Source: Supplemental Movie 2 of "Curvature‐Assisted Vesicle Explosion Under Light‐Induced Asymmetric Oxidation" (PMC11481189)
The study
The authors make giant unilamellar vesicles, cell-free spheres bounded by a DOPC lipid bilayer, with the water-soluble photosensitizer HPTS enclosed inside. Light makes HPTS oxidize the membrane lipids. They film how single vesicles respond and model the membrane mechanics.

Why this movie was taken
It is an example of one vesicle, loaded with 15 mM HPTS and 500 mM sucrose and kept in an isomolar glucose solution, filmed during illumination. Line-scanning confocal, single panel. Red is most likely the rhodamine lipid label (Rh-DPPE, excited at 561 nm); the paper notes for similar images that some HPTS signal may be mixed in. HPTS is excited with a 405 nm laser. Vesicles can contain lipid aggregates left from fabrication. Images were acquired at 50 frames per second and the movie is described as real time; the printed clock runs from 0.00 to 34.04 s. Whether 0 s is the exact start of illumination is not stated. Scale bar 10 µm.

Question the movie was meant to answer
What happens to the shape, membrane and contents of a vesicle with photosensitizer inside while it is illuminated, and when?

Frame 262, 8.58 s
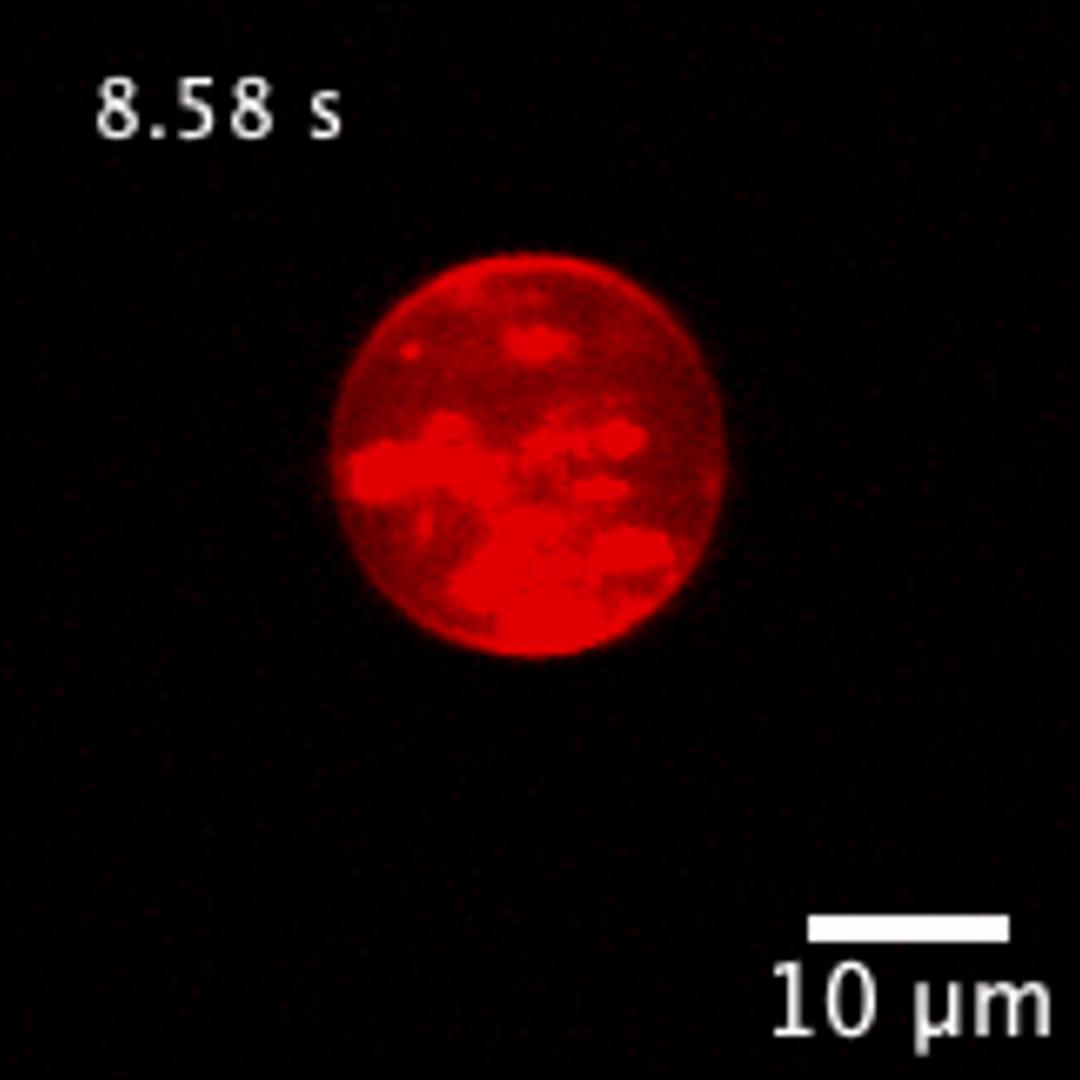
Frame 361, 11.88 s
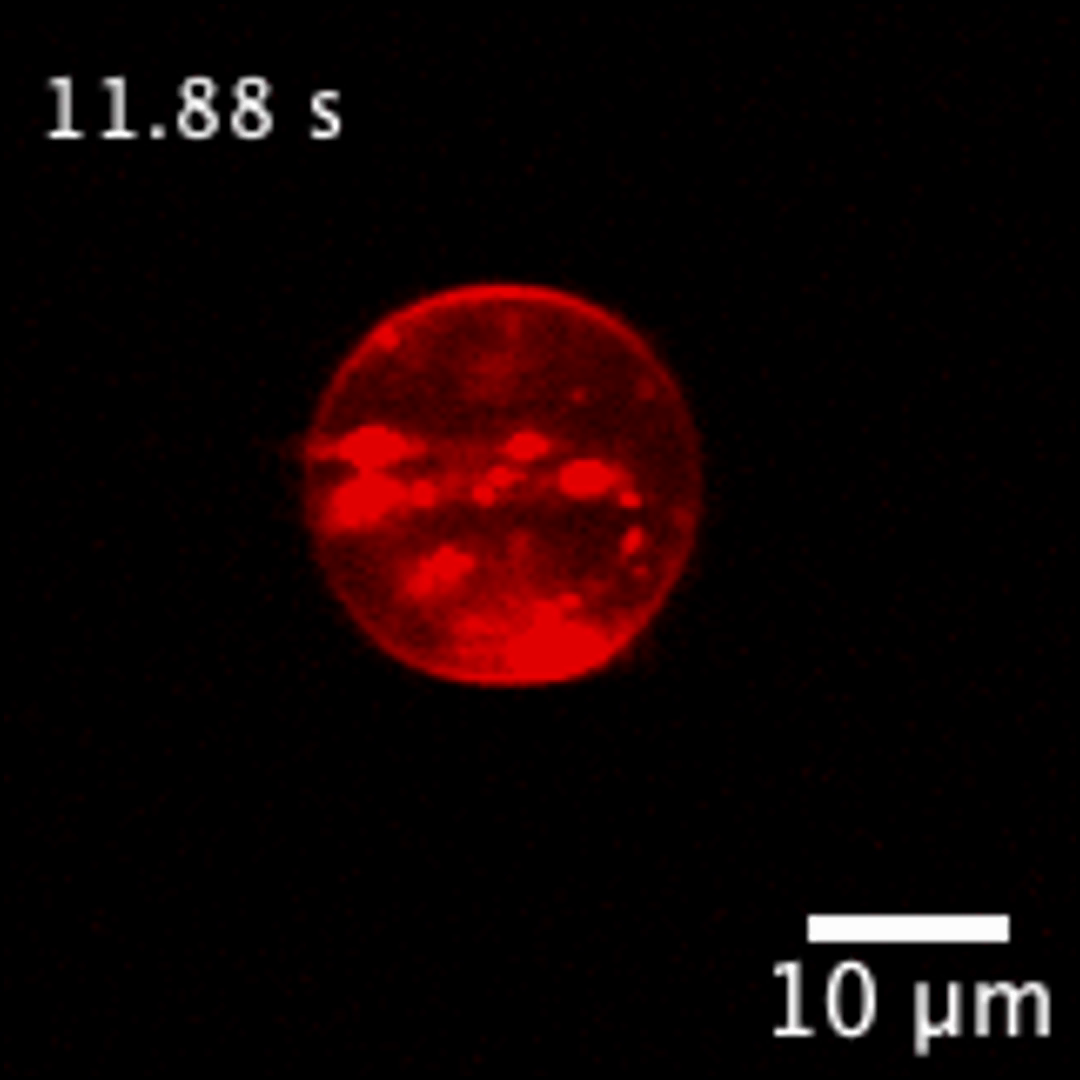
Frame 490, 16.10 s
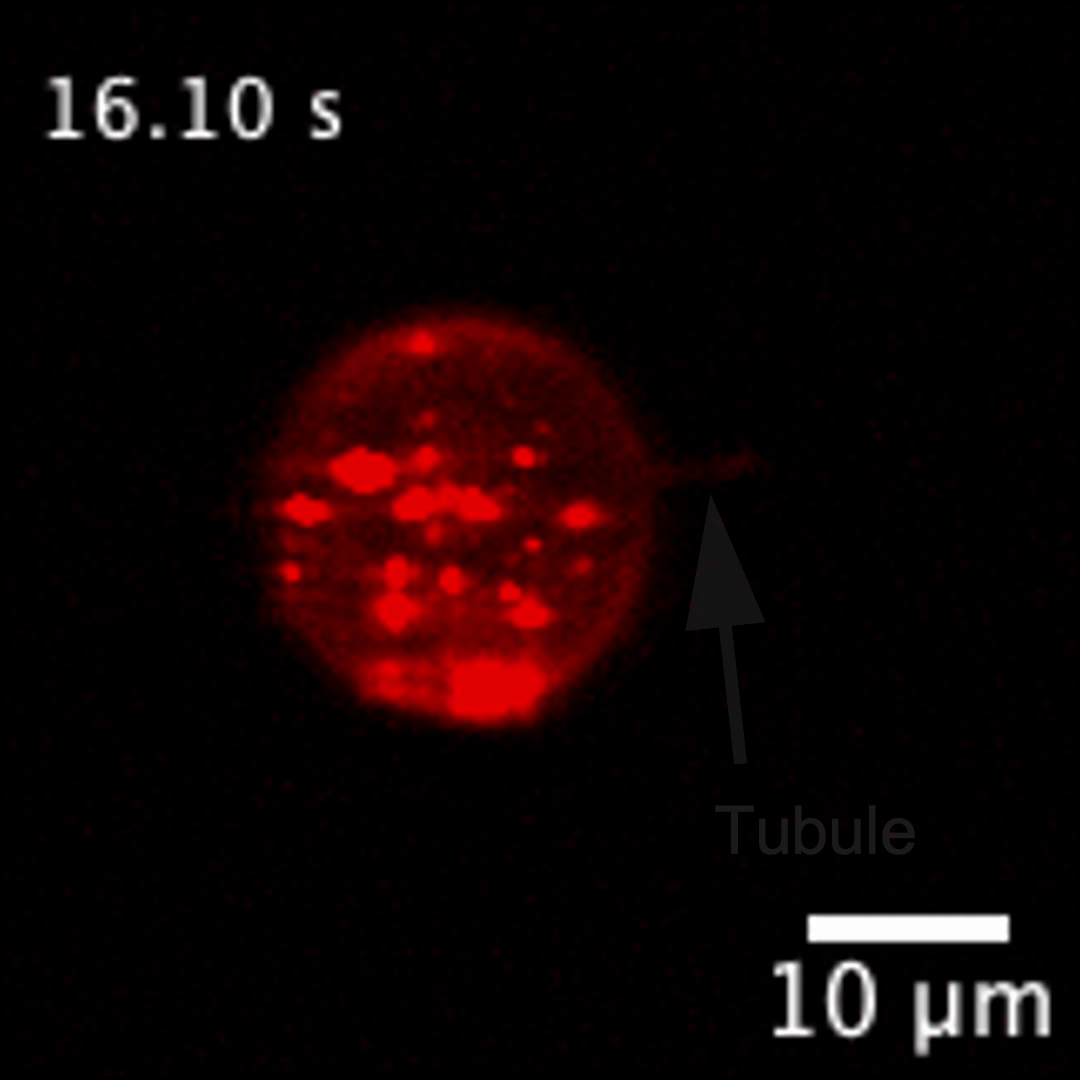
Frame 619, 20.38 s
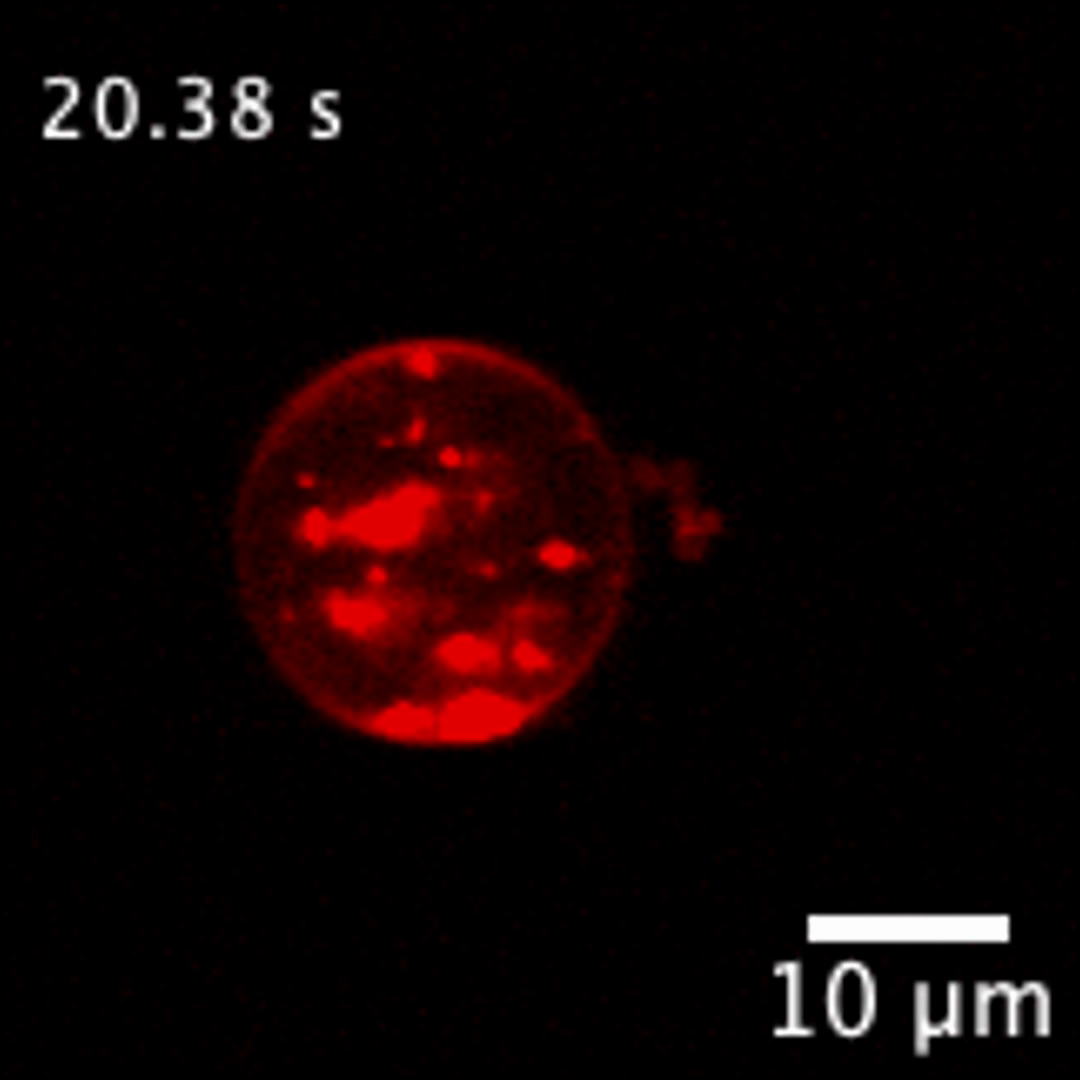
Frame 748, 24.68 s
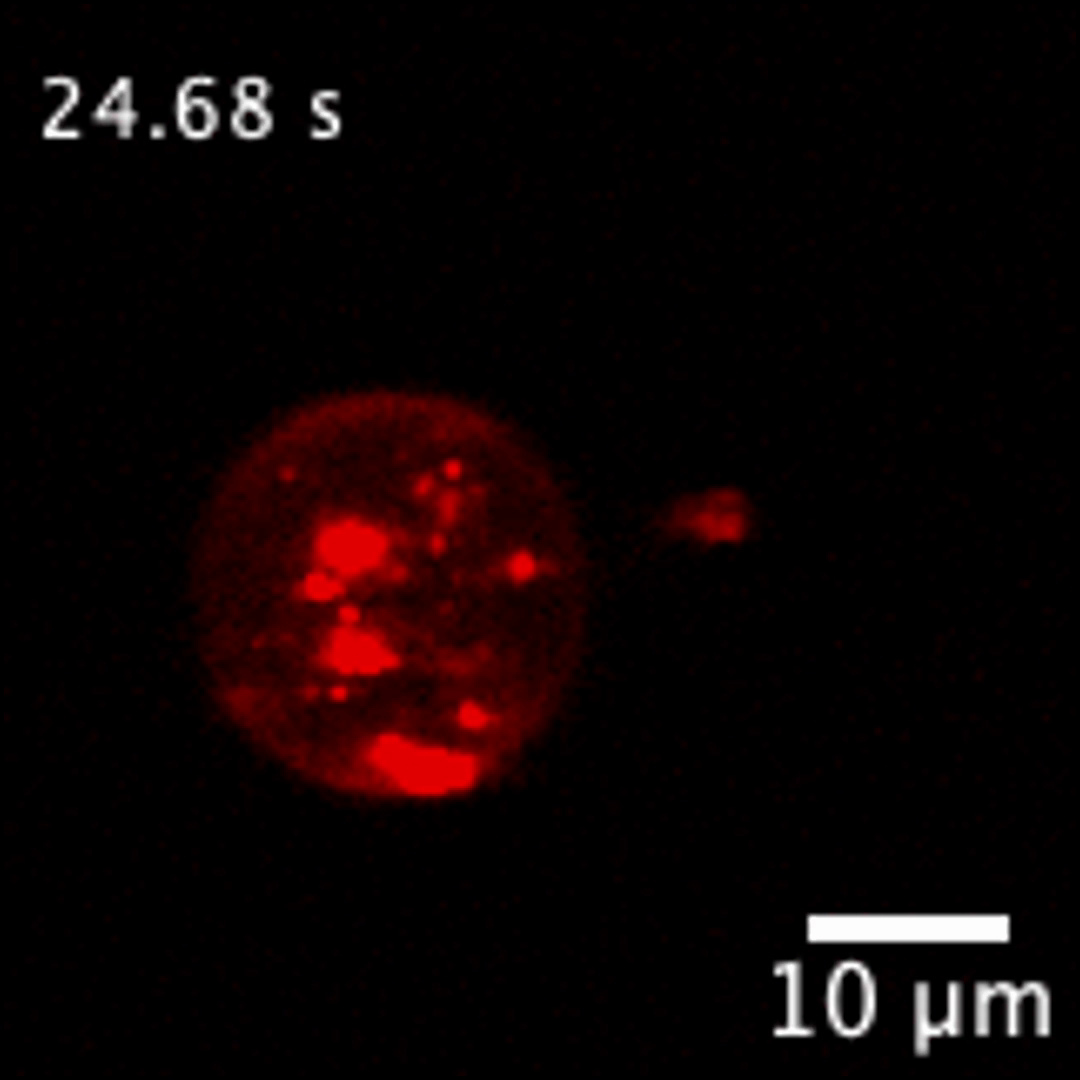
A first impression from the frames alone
Shape changes and poration come after most of the luminal HPTS signal has faded. Frames: the lumen falls out of saturation from about 5 s and is much dimmer by 8.6 s, yet the bud appears near 10.5 s, the tubule at 14.6-16.1 s and the pore near 25.7 s. If the signal tracks active dye, the mechanics lag the main photochemical dose. Inference: damage may accumulate, continue through radical chains or chain cleavage, or act through slow solute exchange. Oxidized bilayer might admit external glucose faster than it releases larger sucrose, drawing in water, consuming slack and finally building tension at almost constant diameter. This would link early excess area to later rupture.

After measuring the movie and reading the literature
Photosensitizer glow fades before tubules and rupture
In 2 of 2 filmed vesicles followed to rupture, most of the trapped light-sensitive dye's glow was gone before tubules and then rupture appeared, but a third vesicle deformed while its dye still glowed, and no movie tests whether the late changes still need light.

First, what could not be tested: no movie turns the light off, records HPTS alone and unclipped, or matches the sugars. Whether late rupture still needs light is therefore open.

What is seen is the order. In 2 of 2 vesicles followed to rupture, most glow is gone before tubules and rupture. In the main movie the interior is clipped from 0.06 s, which hides the early fade. The blur halo outside is never clipped and decays from the start with a 2.3 s time constant; the lumen gives 3.2 s later. The mismatch means one exponential is only approximate. The bud appears at 10.4-10.7 s and the pore at about 25.7 s. Fits leave 1-5% of the dye signal at the bud. If the whole remaining floor were dye, about 3% could persist near the pore. In Movie S3 the time constant is 2.5 s, the tubule appears at about 13.5 s and the explosion at about 23.1 s.

The broad title is too wide. Movie S1's vesicle deforms at 0.5-1.8 s while bright, so only tubules and rupture lag.

The ordinary explanation is accumulated damage: fast hydroperoxides, slower truncated lipids, membrane lost in tubules, then tension. This is the authors' account. Against an early-dose version of it, light stays on, the label fades too, and at 5 mM many vesicles porate only with exposure extended to 3 min. Continuing photochemistry is nearly as likely.

Sugar-driven swelling is less supported but not excluded. The main diameter rises 0.6% at most and falls back before the pore. S3 is 0.95% larger just before explosion, about 2% in area, though a change in how the edge looks may explain that. The supplement says no swelling was seen.

The source says HPTS 'subsides' and shows 15 mM pores over a range including 25.7 s. In the parts I read it does not measure the fade or use it in the kinetics. I opened Figs 2, 3, 6, S3 and S5, not Figs 1, 4, 5 or the other supplementary figures.

Nearest outside work opened: Ce6 vesicles change shape in seconds, with pores after minutes. What remains new is a measured fade and one model problem. If activity follows glow, the paper's equation plateaus by 10 s rather than falling. That calculation was not fitted to their points, and older vesicle studies remain unopened. Shuttering the light at 8-10 s would decide.

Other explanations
1) Continuing photochemistry by residual HPTS, photoproducts or dye at the membrane under light that stays on. For: paper fits constant rates past 30 s; late poration at 5 mM; 3% residual signal not excluded. Against: nothing decisive. About 35%.
2) Swelling by faster glucose entry. For: S3 diameter is +0.95% just before explosion (about 2% area, 3% volume if spherical), main +0.3 to +0.6%; the paper takes 4% area strain for rupture, and shed membrane could hide influx. Against: main falls back before the pore; S3 is non-monotonic and its rise coincides with the image changing from a filled disc to a rim and with tubules at the edge, either of which can shift an edge fit; SI states no swelling was observed. Fig. S5B does not settle it, since its sugars were not checked. About 15%.
3) Leakage of HPTS rather than bleaching. Against: decay begins at the first lit frames at similar rates in three vesicles, and exterior background does not rise before rupture; the main background rises 0.8 to 2.9 only after the pore, when ejected material and label removal confound it. Dilution outside could hide leakage. About 5%.
4) Clipping, display or focus artefact. Against: unclipped halo and S3 agree. Two defocus spells were cut from the diameters, not from every intensity plot. Under 3%.

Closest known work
Nearest is the source, PMC11481189 (opened): same event order, fade mentioned, accumulated damage proposed. Left as new: the 2-3 s fade, its timing against late events in two vesicles, and its conflict with constant rates. PMC8323123 (passages opened): Ce6 vesicles change shape in seconds and form pores after minutes of light; outside, membrane-bound dye, and no dye-fade comparison in the passages read. PMC11603768 (passages opened): leakage correlates with MDA, a late oxidation product; iron not light, and pure DOPC was little permeabilized, which weakens the parallel. PMC6096984 (abstract only): photoswitch area gain and budding, no oxidation. Heuvingh and Bonneau 2009 and Sankhagowit 2014 are cited by the source but were not found or opened; they may already treat bleaching.

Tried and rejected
Rejected clipping as the source of the fade timing (halo). Threshold diameter suggested shrinkage (465 to 417 px, then 421 to 410 px); replaced by edge fits because of glow and defocus. Median lumen rejected: aggregates dominate. Early ellipticity in main and S3 did not clearly exceed frame 1 in the early sampled frames, whereas the same measure finds 0.04 in S1; glare may hide small changes. A red haze below the vesicle after the pore (frames 841-881) is unidentified; released dye or out-of-focus membrane is possible. My first report omitted the S3 diameter rise and treated the fitted floor as dye-free; both are corrected. A check opened a wrong paper. Searches found no light-stop or dye-fade test of this kind.

